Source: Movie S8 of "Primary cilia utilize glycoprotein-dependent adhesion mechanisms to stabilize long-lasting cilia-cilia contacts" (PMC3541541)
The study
The authors ask whether primary cilia of neighbouring mammalian cells touch one another, and what kind of molecules might hold such contacts together. Much of the work uses MDCK (dog kidney epithelial) cells grown as a packed layer on transwell filters.

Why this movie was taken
It is one of several acute treatment tests. Adhesion molecules with immunoglobulin-like domains need disulfide bonds, so the reducing agent DTT (10 mM) was used. Touching cilia were located first, the filter was moved to the treatment solution, and the same cells were found again and filmed. Live confocal z-stacks are shown as one side-view 3D projection, with cilia extending from the apical (upper) side of the cell layer. Green is a fluorescent protein marking cells and cilia; the text does not say which one here (the study used tubulin-GFP and the membrane protein Smo-YFP). Arrows at lower left show the axes. The printed clock runs to about 2 h 5 min, roughly 5.7 min per frame if evenly spaced. No scale bar is visible.

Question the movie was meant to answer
What happens over time to the cilia, their contacts and the cell layer in a disulfide-reducing agent?

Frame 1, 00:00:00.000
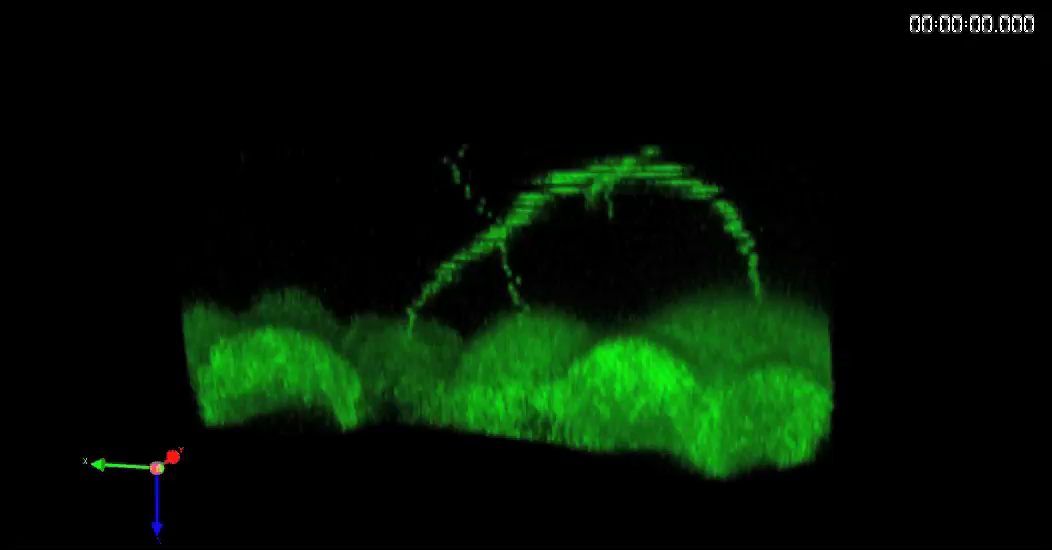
These MDCK cells form a packed kidney epithelium, and each polarised cell can raise a single primary cilium from its apical face: a microtubule axoneme anchored at a basal body and wrapped in its own membrane, which senses flow and carries signalling receptors. Here two cilia rooted on well-separated cells rise and lean together into one continuous arch, which suggests that they are joined near the crown, since free cilia would more likely end in separate tips. A thinner cilium rises from a cell between them and meets or passes behind one limb; a side projection cannot distinguish contact from overlap. The stepped, streaked crown probably reflects sway between optical slices, so the arch seems tethered at its feet yet flexible above.

DTT will test what holds such a bridge. Immunoglobulin-like domains are commonly stabilised by internal disulfides, so reducing them should weaken adhesion of that type, while cadherin ectodomains rely mainly on calcium. DTT is not selective, however, and 10 mM could also stress the cells through other disulfide proteins and secretory-pathway folding.

At clock zero, which follows transfer into DTT by an unstated delay, the arch is intact and the cells remain a continuous layer with smoothly domed apical surfaces, showing no obvious damage yet.

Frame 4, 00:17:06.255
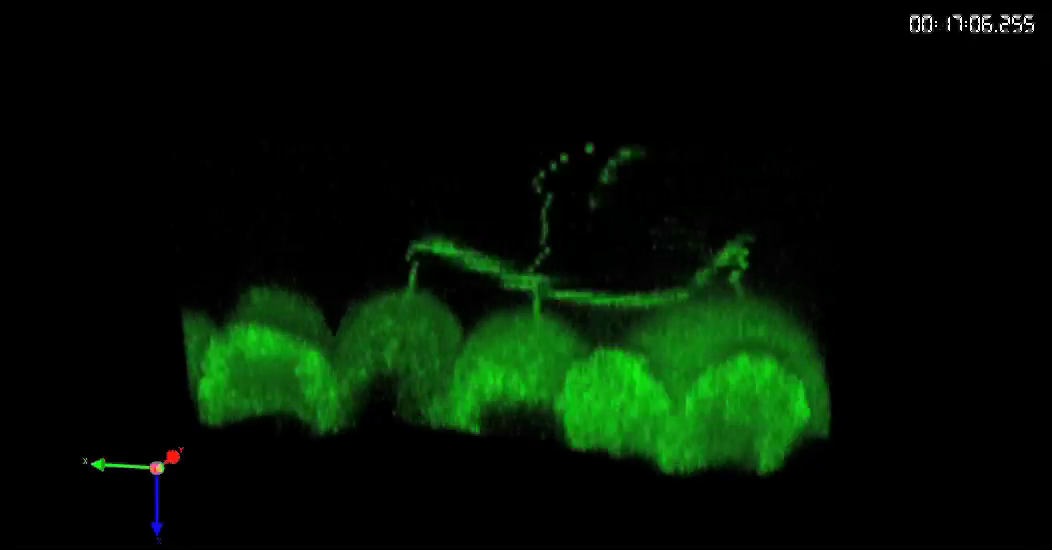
The cilium-to-cilium bridge survives the first 17 minutes in DTT but changes shape. The arch is lower by about 6 minutes, and by 11 minutes it hangs as a shallow sag between two short, upright ciliary bases, dipping further by 17. Its feet have barely moved apart, so stretching by separating cells is unlikely. More probably the shafts are bending or swinging in depth, through fluid motion or lost stiffness. One end of the span juts slightly past an upright base at 11 minutes and the other ends in a small fork, which hints that the cilia overlap along part of their length rather than meeting only at the crown.

The middle cilium crosses the span and continues above it as a beaded tip, with contact still unproven. A separate oblique piece appears near the top of the imaged volume from about 6 minutes; it may be another cilium, or the same one looping back. At 11 minutes a cilium on a cell outside the bridge also swings briefly into view, so some cilia are visible only intermittently.

The epithelial cells respond too: their apical domes become rounder, clefts between neighbours deepen and dark hollows widen beneath several cells. They are probably rounding up as adhesion weakens or cortical tension rises. The hollows may be lifted bases, but basal nuclei that exclude the marker, or a shift in imaged depth, could look similar.

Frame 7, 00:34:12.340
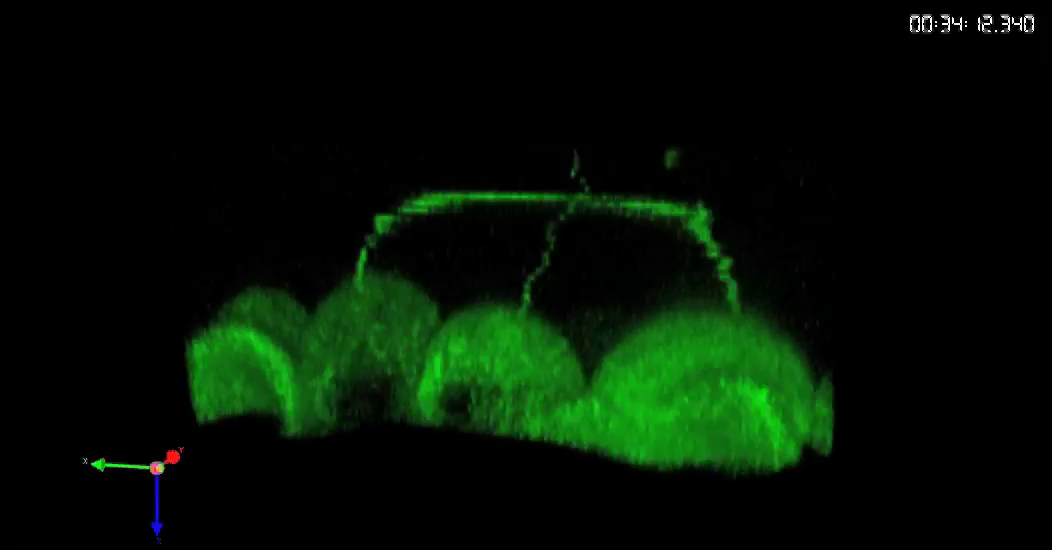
The bridge still holds at 34 minutes, so this reducing treatment has not visibly broken the cilium-to-cilium link. The joined cilia rise from the sag into an arch by about 23 minutes, lie nearly straight at 28, then stand as a high, flat-topped span. This reversal argues against my earlier suggestion of lost stiffness: the sag was more likely flexing or swinging in depth, probably driven by fluid motion. One ciliary foot shifts outward with its cell, widening the projected span modestly, and the link accommodates this without a visible gap.

The middle cilium can be followed only up to the crest of the bridge at 23 minutes, so a brief contact is possible. By 34 it crosses at a different point and its beaded tip is visible beyond again, which favours passing or sliding over firm attachment, though projection still cannot settle contact. The separate oblique piece stays near the top of the imaged volume, well away from this tip.

Below, the epithelial cells rearrange. The small, bright cell beside the middle one loses its separate dome, perhaps flattening or being overlapped by neighbours, while the middle cell's basal hollow shrinks. Rounded apical domes persist, but the layer is not simply detaching.

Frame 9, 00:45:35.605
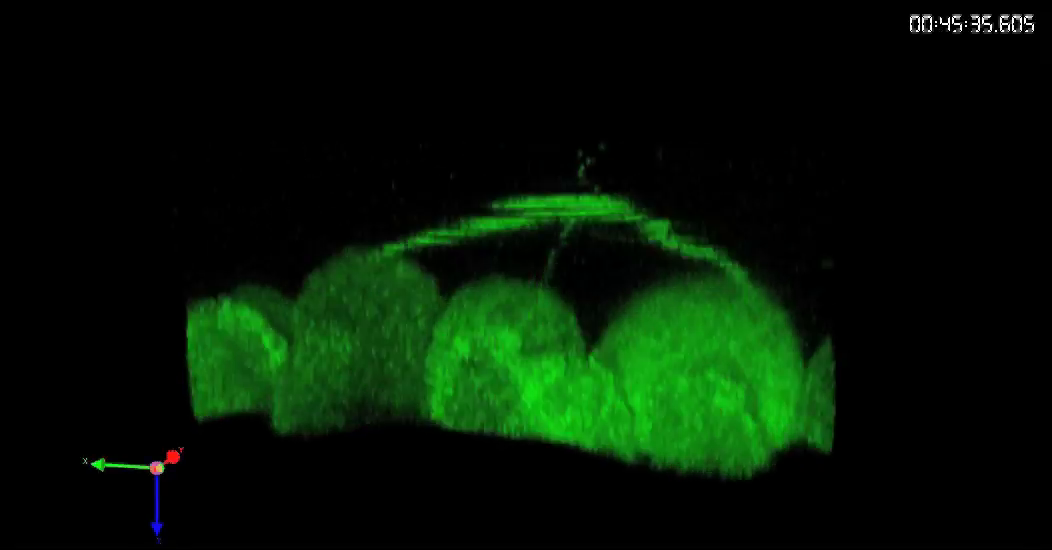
The ciliary bridge persists at 45 minutes while the cells beneath it become taller. The arch first peaks lopsidedly toward the leftmost ciliary foot, then becomes a low, central dome whose limbs leave the cells at shallow angles. Both ends stay on the same cells, so the joined cilia probably pivot and flex about anchored bases. Streaks in the crown suggest movement between optical slices or overlapping shafts; the brief stepped break in one limb is better explained by movement than by separation, because the span is continuous again by the next time point.

The middle cilium's crossing point shifts and returns, leaving sliding or independent sway more likely than fixed attachment.

The apical domes rise while the basal edge barely moves, and the hollows largely fill. This suggests rounding or swelling, perhaps from DTT stress, rather than progressive detachment. The small bright cell reappears as a dome, so my suggestion that it flattened looks wrong; it was probably temporarily hidden or displaced.

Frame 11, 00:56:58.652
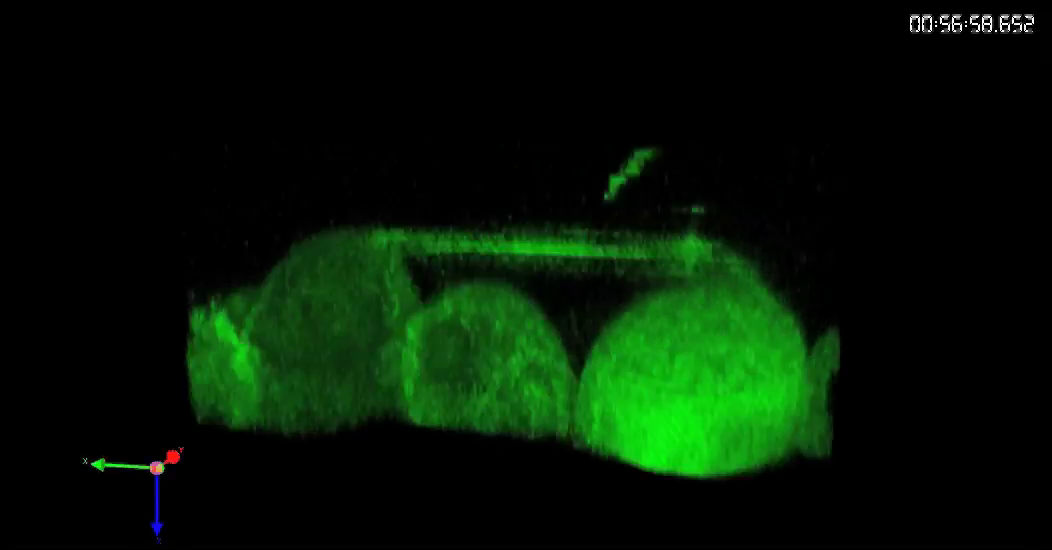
The joined cilia fold down again without visibly separating: by 51 minutes the dome has become a nearly straight span just above the cells, and it stays low and continuous at 57. The foot on the larger outer cell is now hard to locate against that cell's rounded flank, so the cilia may be swinging in depth, overlapping more, or being drawn straight as the cells change shape. The haze around the span, with a bright knot near one end, suggests motion during the scan. An hour in DTT has therefore not clearly broken the link, although separate cilia overlapping in projection could look similar.

The middle cilium can no longer be traced to its cell; it may be too faint, too mobile or lying against the span. The oblique piece high above the bridge is not its newly shed tip, because a similar piece has appeared there since about 6 minutes, often alongside the middle cilium. It is probably part of another cilium whose shaft is too faint or mobile to follow, or a looped-over length re-entering the imaged volume.

The cells change sharply after 51 minutes. The small bright cell disappears, and its larger neighbours become smooth domes divided by a deep cleft. Continued rounding as adhesion weakens could explain this, but so abrupt a change may partly reflect a shift of the imaged volume that removed a foreground cell.

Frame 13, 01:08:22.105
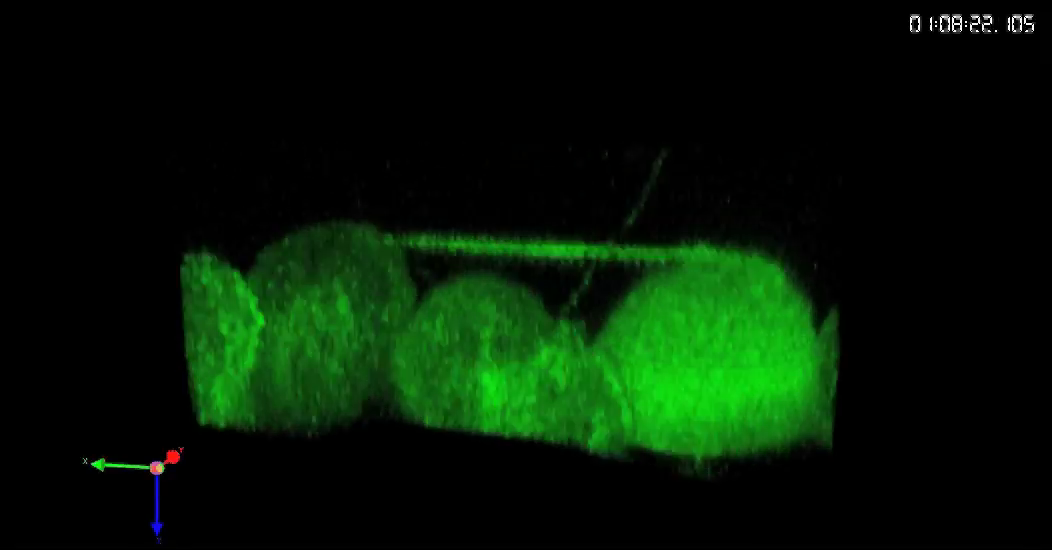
The joined cilia settle into a steadier state, still with no visible break after 68 minutes in DTT. They remain a low, nearly straight span, and the haze around it clears by about 63 minutes, suggesting less sway. The span now follows almost the shortest line between its visible ends, which appear slightly farther apart than at 45 minutes because the bright cell's foot lies out on its rounded flank. The link has therefore lost its slack in projection and could be under mild tension, although neither force nor depth is visible. The bright cell's apical surface meets the span, so rounding or swelling may also have lifted it toward the cilium and limited its movement.

A thin cilium becomes traceable, in faint pieces and then as a straight shaft from the cleft past the bridge to the oblique piece at the top of the imaged volume. That piece is therefore probably the distal part of an attached cilium, not debris. Its owner is uncertain: a small cell reappears in the cleft at the shaft's base, but this could also be the middle cilium carried onto its cell's flank. It passes the bridge without deflecting it, which favours overlap over firm attachment.

The small cell's return suggests that it had been hidden or outside the imaged volume rather than lost. The cell at the opposite edge becomes taller and rounder, consistent with continuing stress or weakened adhesion, yet the layer persists.

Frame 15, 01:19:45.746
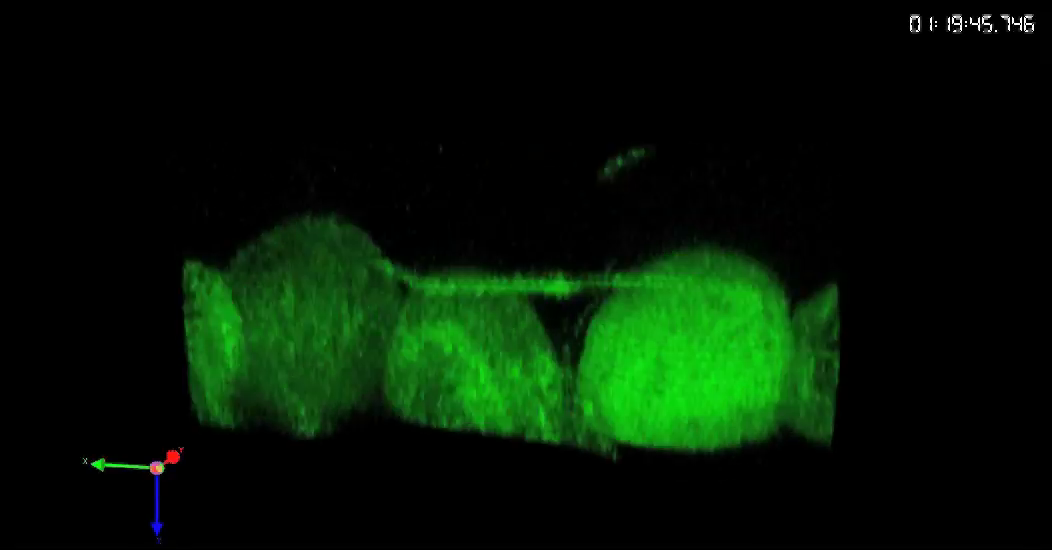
The cilium-to-cilium bridge still holds at about 80 minutes in DTT, while the cells beneath it pull apart. By 74 minutes the span shows two strands near the bright cell. At 80 it lies lower, against the middle cell's apex, as a thick segment ending in a bright knot above the cleft, with a thinner strand continuing to the bright cell. The thick part is probably where the two shafts lie side by side and the knot one cilium's tip, suggesting contact along their lengths; motion between slices could mimic this.

Both outer domes now rise above the span, leaving the ciliary feet on their flanks. My idea that the bright cell's rising surface restrained the cilium therefore looks doubtful.

The cleft deepens almost to the cell bases as the small cell sinks or leaves the imaged volume. The bright cell shifts slightly toward the cleft while keeping nearly the same width, so the opening reflects loss of the tissue between the larger cells rather than their retreat. Weakening lateral adhesion and further rounding are likely, although the cells stay on the filter.

The thin cilium of uncertain owner is still visible low in the cleft and just above the bridge, while the oblique piece at the top of the imaged volume lies flatter; the length joining them has faded, probably through sway.

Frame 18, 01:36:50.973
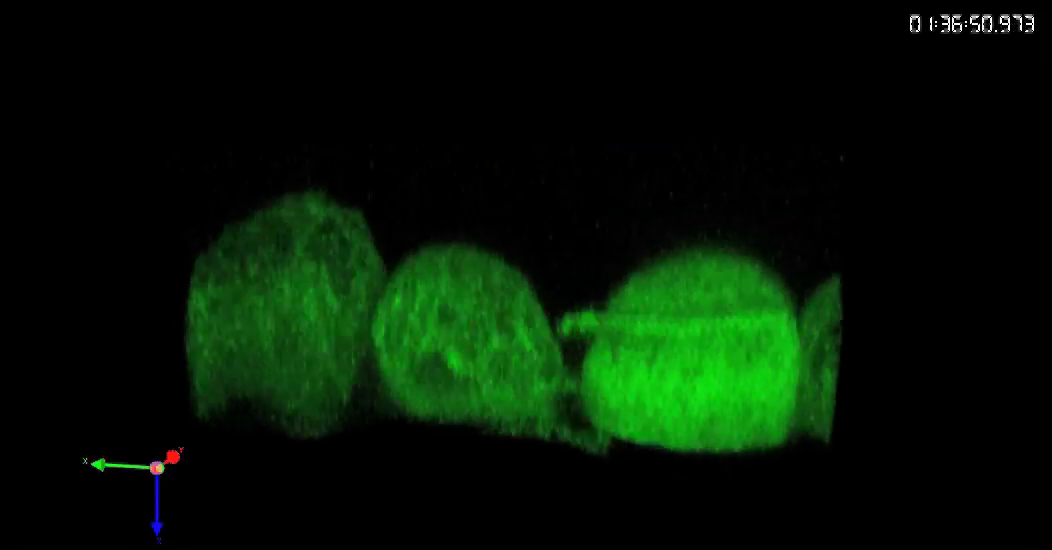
The cilium-to-cilium bridge appears to fail between about 85 and 91 minutes. At 85 minutes it is a straight, sloping strand, its left foot carried higher by the rounded left cell, so tension may have increased. By 91 minutes the bright cell's cilium ends in a free tip over the middle cell, covering only about two thirds of the former span; by 97 that tip has drawn back to the cleft and is thickened, perhaps curled. The rest of the span was presumably the left cell's cilium, which can no longer be traced: it may have folded against its cell, moved out of the imaged volume, retracted or been shed.

Separation fits DTT weakening an adhesion, but pulling by distorted cells, general toxicity or loss of one partner could also end the span. The remaining cilium shows only that both were not lost together. Its limited reach makes my earlier long side-by-side overlap less certain.

The middle cell rounds further, and a dim oval appears inside its lower half with brighter cytoplasm beneath; it is probably the nucleus or a vacuole rather than a lifted base. The oblique piece above the layer stays out of view. Weakening adhesion or cell stress therefore probably continues.

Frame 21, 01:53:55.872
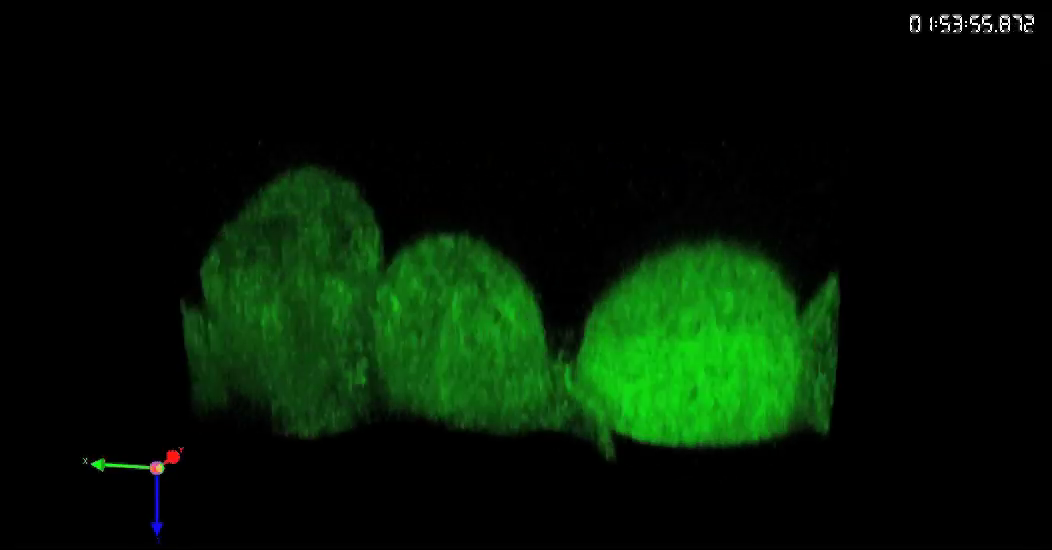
The last visible partner of the former bridge, the bright cell's cilium, now disappears too. At 97 minutes its free end still reached over the cleft; by 102 it ends over its own cell, about a third shorter in projection, by 108 only a compact spot remains near its foot, and by 114 nothing can be traced. This stepwise shortening toward the base could be retraction, but gradual resorption in other kidney cells averages under 0.1 µm per minute, while most cilia there are lost abruptly by shedding [PMC6699714]. Swinging toward the viewer would foreshorten the shaft into an end-on spot, while curling up followed by shedding is also possible. The cilium's survival after the break was therefore brief or only apparent, so general toxicity becomes harder to separate from a specific loss of adhesion.

The cells remain on the filter but stay rounded. The left cell narrows into a taller dome, exposing a neighbour at its flank, and the dim oval inside the middle cell is no longer distinct, perhaps because the cell turned or the imaged plane shifted. Dim, ragged material in the cleft is probably the small cell, shrunken or squeezed. A strand running down the bright cell's side and just below its base may be that cell's foot or a retraction fibre left as neighbours part; its owner is unclear. The left cell's cilium has not returned.

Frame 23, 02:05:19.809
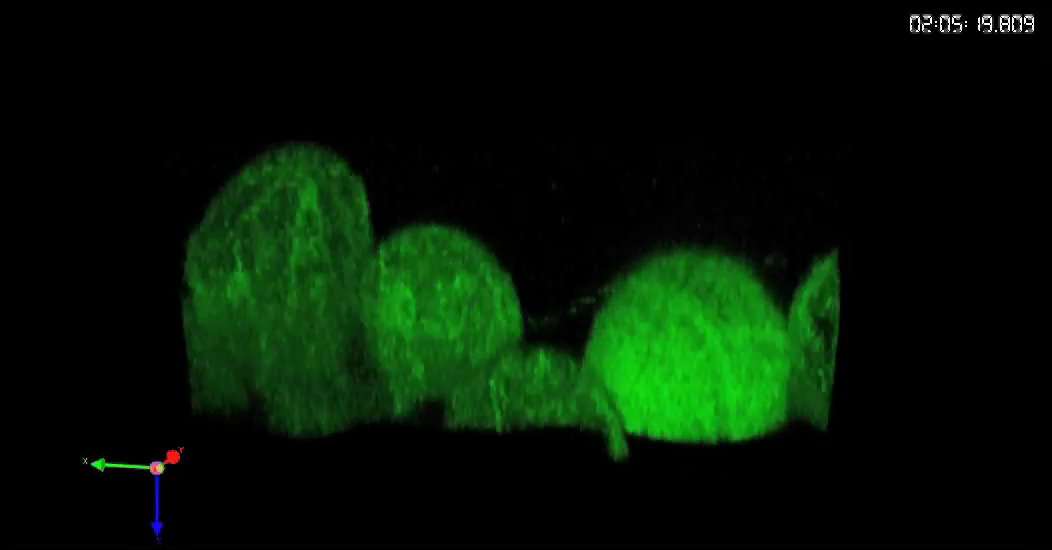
A cilium-like strand returns, but the bridge does not. By about 2 h, a faint, broken strand slopes from the middle cell's flank up over the cleft; by 2 h 5 min it has dropped low across the cleft, ending against the bright cell. It may be the thin cilium seen earlier in the cleft, the middle cell's cilium or the bright cell's swinging back into view, though a shed piece is possible. Absence at 114 minutes therefore did not prove that every cilium had been lost.

The small cell re-forms a dome in the cleft and then broadens, so my suggestion that it had shrunk looks wrong; it was probably displaced or hidden. The middle cell narrows into a near-sphere and its base lifts, while the left cell rises until it reaches the top of the imaged volume, at roughly twice its early height. This is consistent with weakening adhesion and continuing stress.

The link outlasted over 80 minutes of DTT and vanished only after the cells were distorted. This argues against rapid disulfide-dependent release, but leaves slow reduction, pulling and toxicity unresolved.

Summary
MDCK epithelial cells raise microtubule-based primary cilia from their apical surfaces. Here cilia from two separated cells form a continuous arch, probably joined along part of their length, while a third cilium crosses it and appears to move independently. In 10 mM DTT the arch sags by 17 min, rises to a flat-topped span by 34, and becomes a low, nearly straight span by 57–68. It stays attached to the same two cells, so the cilia flex and pivot at first and later lose their slack as the cells change shape. Another oblique ciliary piece recurs near the top of the imaged volume; a thin shaft of uncertain owner connects it to the cleft at 68 min.

Meanwhile the cells round, rise unevenly and separate along deepening clefts, consistent with weakening lateral adhesion, raised cortical tension or swelling; the left cell roughly doubles in height. The span is last continuous at about 85 min. By 91 the bright cell's cilium ends freely, covering about two thirds of the former span, and its partner cannot be traced. No cilium is traceable at 114; a faint strand reappears by about 2 h. At 2 h 5 min, strongly rounded cells remain on the filter, but the bridge has not returned.

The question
The movie answers partly. The apparent ciliary contact persists for over 80 min in DTT (0, 34 and 68 min frames), then is lost between about 85 and 91 min; the 97 min frame shows the separated state. The layer persists but becomes a row of rounded, partly separated cells (97 min and 2 h 5 min). Prolonged persistence gives no support for a contact that quickly depends on accessible disulfides. Late loss is not specific to reduction either: in the study's EGTA movie, where calcium rather than disulfides is targeted, one long contact between rounded cells also lasts past 1 h 40 min and is then lost by 1 h 55 min, and in its trypsin–EDTA movie a contact spans rounded cells for about an hour. Pulling by distorted cells, toxicity, loss of one partner and imaging damage therefore remain possible. One field, without an untreated control here, cannot identify the adhesive molecule.

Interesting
1. The ciliary link outlasts visible disruption of the cell layer, as in the EGTA and trypsin–EDTA movies. Its adhesion may be stronger, less accessible to these treatments or chemically different from lateral junctions. Confidence is moderate for the order, low for the cause. Test: image junction markers and differently labelled partner cilia across DTT doses, with untreated controls and washout.

2. The arch becomes a straight span before it fails. Its projected path shortens by only about 10–15%, while its visible ends move about 15–20% farther apart. Cell rounding may therefore take up slack and load the contact until it slips. Confidence is low, because projection hides depth and one foot is hard to locate. Test: measure 3D ciliary lengths, overlap and foot spacing in two-colour mosaic cultures, and block contractility.

3. The bright cell's cilium shortens to a spot within about 20 min of separation. Release may trigger curling, retraction or shedding, or it may simply swing toward the viewer. Confidence is low. Test: film axoneme, membrane and basal-body markers together, collect shed cilia, and sever contacts by laser without DTT.

